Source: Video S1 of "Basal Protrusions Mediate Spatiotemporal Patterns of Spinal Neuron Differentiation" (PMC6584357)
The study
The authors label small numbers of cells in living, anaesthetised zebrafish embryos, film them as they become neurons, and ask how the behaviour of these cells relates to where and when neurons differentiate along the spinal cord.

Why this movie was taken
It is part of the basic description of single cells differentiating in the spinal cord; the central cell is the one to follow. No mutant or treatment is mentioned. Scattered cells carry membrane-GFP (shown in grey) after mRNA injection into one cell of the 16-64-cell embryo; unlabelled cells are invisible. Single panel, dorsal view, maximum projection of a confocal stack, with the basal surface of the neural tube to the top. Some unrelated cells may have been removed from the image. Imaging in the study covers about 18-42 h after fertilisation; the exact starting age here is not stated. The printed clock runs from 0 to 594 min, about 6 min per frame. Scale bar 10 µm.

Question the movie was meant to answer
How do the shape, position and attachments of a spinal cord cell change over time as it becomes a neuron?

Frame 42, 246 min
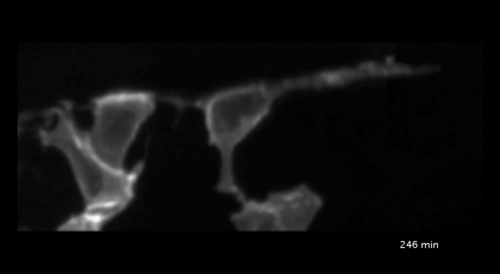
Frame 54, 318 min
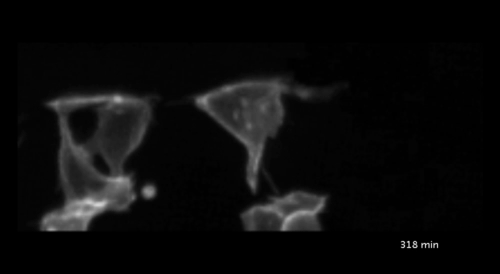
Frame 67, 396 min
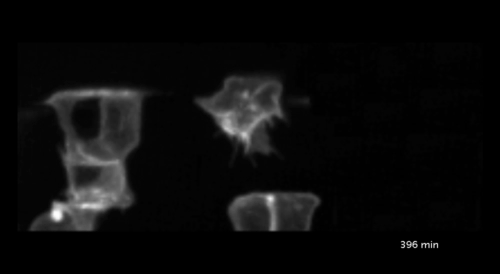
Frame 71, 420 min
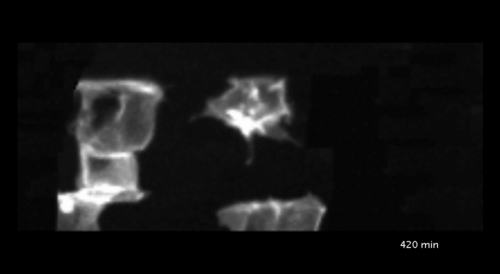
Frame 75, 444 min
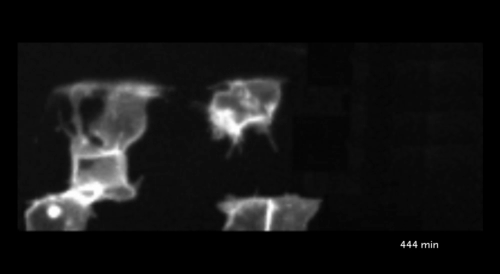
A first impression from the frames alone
The long basal arm collapses within minutes of apical separation, as if the two attachments were coupled. The arm stays about 20 µm long for hours. A clear gap at the stalk foot appears by 306 min. The arm then drops to about 7 µm between 312 and 318 min and is essentially gone by 348 min, while the stalk is absorbed by about 372 min. The order suggests that apical release, or the signal behind it, switches off arm maintenance, for example by reorganising microtubules or raising contractility throughout the cell. The reverse, an arm programme timing apical release, is also possible. The whole field shifts at 312-318 min, so the speed is uncertain, but the arm never recovers. This is one cell and a correlation only.

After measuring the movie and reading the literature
A young neuron's side arm retracts near detachment
In one spinal cord cell becoming a neuron, the long side arm is lost at about the time the cell lets go of the inner surface, and the source paper already reports that the two events are close in time but not in strict step.

The tests that would decide cause, cutting the stalk, blocking release, or full stacks with a junction marker, cannot be run here. Everything below concerns timing, in one neuron and one progenitor measured, plus the paper's counts.

A zebrafish spinal cord cell becoming a neuron briefly takes a T shape, with two arms on the outer surface and a stalk to the inner one. The first reader proposed that stalk release makes the long arm collapse.

The loss of the arm is real. It measures about 18-26 µm over 192-306 min, 9 µm at 318, 7-8 µm at 324-330 and is nearly gone soon after, without recovery. Its speed is doubtful: the main step coincides with a whole-field discontinuity, and an earlier temporary drop at 174 min coincided with another.

The order is doubtful too. A 2-4 µm gap to the labelled cell opposite opens at 306-312 min, which favours the first reader. It narrows to 1-2 µm with filopodial bridges at 318-324 and widens from 336. That cell lies across the apical line, so the gap is not itself release. The authors mark detachment of this same cell at 342 min, after the arm shortens.

I also asked whether the arm fades first. Its signal falls 48% from 264 to 300 min, steeper than any earlier change over the same interval. However, similar absolute levels occur in earlier frames, more often after correction for neighbour brightness, and depth movement could contribute. I treat this as a hint only.

In a non-apical progenitor, 1 of 1 seen, the arm is about 51 µm just before release, 47 µm forty minutes after, and 25 µm more than two hours after; the paper plots it. So release need not bring rapid collapse in that cell type. A lamc1 mutant cell with only short arms still detaches, so long arms are not needed for release.

The paper has asked this question on more cells: arm retraction first in 19 of 24, detachment first in 5 of 24, described as roughly simultaneous, not strictly synchronized and possibly independent. A later paper repeats the order. Arms contain dynamic microtubules, but no role in retraction was tested in what I read.

The loss is an ordinary and published step. Release as a trigger is not supported. Two loosely timed parts of one programme is my preferred reading, about 65%, and the common cause is inferred.

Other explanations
1. Release triggers collapse (first reader), about 10%. For: gap of 2-4 µm at 306-312 before the length drop; detachment first in 5 of 24 cells. Against: detachment second in 19 of 24; authors mark release of this cell at 342 min; near-contact returns at 318-324; mmc4.
2. Arm retraction times or permits release, about 15%. For: the 19 of 24 order; lamc1 arms also retract first. Against: 5 of 24 reversed; mmc4. Perturbation bearing on it: lamc1 cells with short arms still detach (1 of 1 seen), so long arms are not needed, but this does not test timing.
3. No relation beyond coincidence, about 10%. One cell cannot exclude it.
Separate question, not exclusive with these: the size of the single 312-318 min step owes much to acquisition or tissue pose, about 40%. For: whole-field break there, reversible drop at another break at 174 min, masked background. Against: soma and arm stub stay visible; the loss is permanent and the authors also give 348 min as its end, so artefact as the cause of the loss itself is under 5%.

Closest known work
Nearest: PMC6584357 (source; text passages, figures and supplement pages opened). Same cell, same two events, and a count of order in 24 cells. What is left as new: nothing established; only an unproven hint that arm signal declines about half an hour before a lasting gap in 1 cell. PMC9638849 (opened in passages): a later paper on zebrafish spinal neurons, same order (arms, apical attachment, axon); centrosome and cilium withdraw with the apical process, no visible abscission in 64 of 72 cells; does not test coupling to the arms in the passages read. PMC7345741 (opened in passages; review sharing an author with the source): basal and apical retraction precede the axon. PMC1636330 (opened in passages): retinal ganglion cells, apical retraction and axon timing, no comparable transient arms in the passages read. PMC5653239 (opened in passages): chick and mouse delamination; nothing on basal arms in the passages found. PMC5356445 (not opened, abstract only): zebrafish non-apical progenitors.

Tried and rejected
My own first claim that dimming clearly precedes the gap was weakened by a whole-series control: the fall is the steepest in the series, but the level is within or near the earlier range until 300-312 min. Tip by connected component and soma thickness: unstable, replaced. Bleaching: soma and neighbour near steady over 264-300 min, though soma falls from 81 to 41-54 over 132-204 min. The gap at 306 as definite release: rejected. Frame 56 has a different contrast (80.7% near-zero pixels), so its brightness was not used. mmc4 tip also jumps between 199 and 212 min as image quality changes, so only later values on the same settings were compared. Left arm not measured because it overlaps the neighbour. mmc5 and mmc6 not opened.

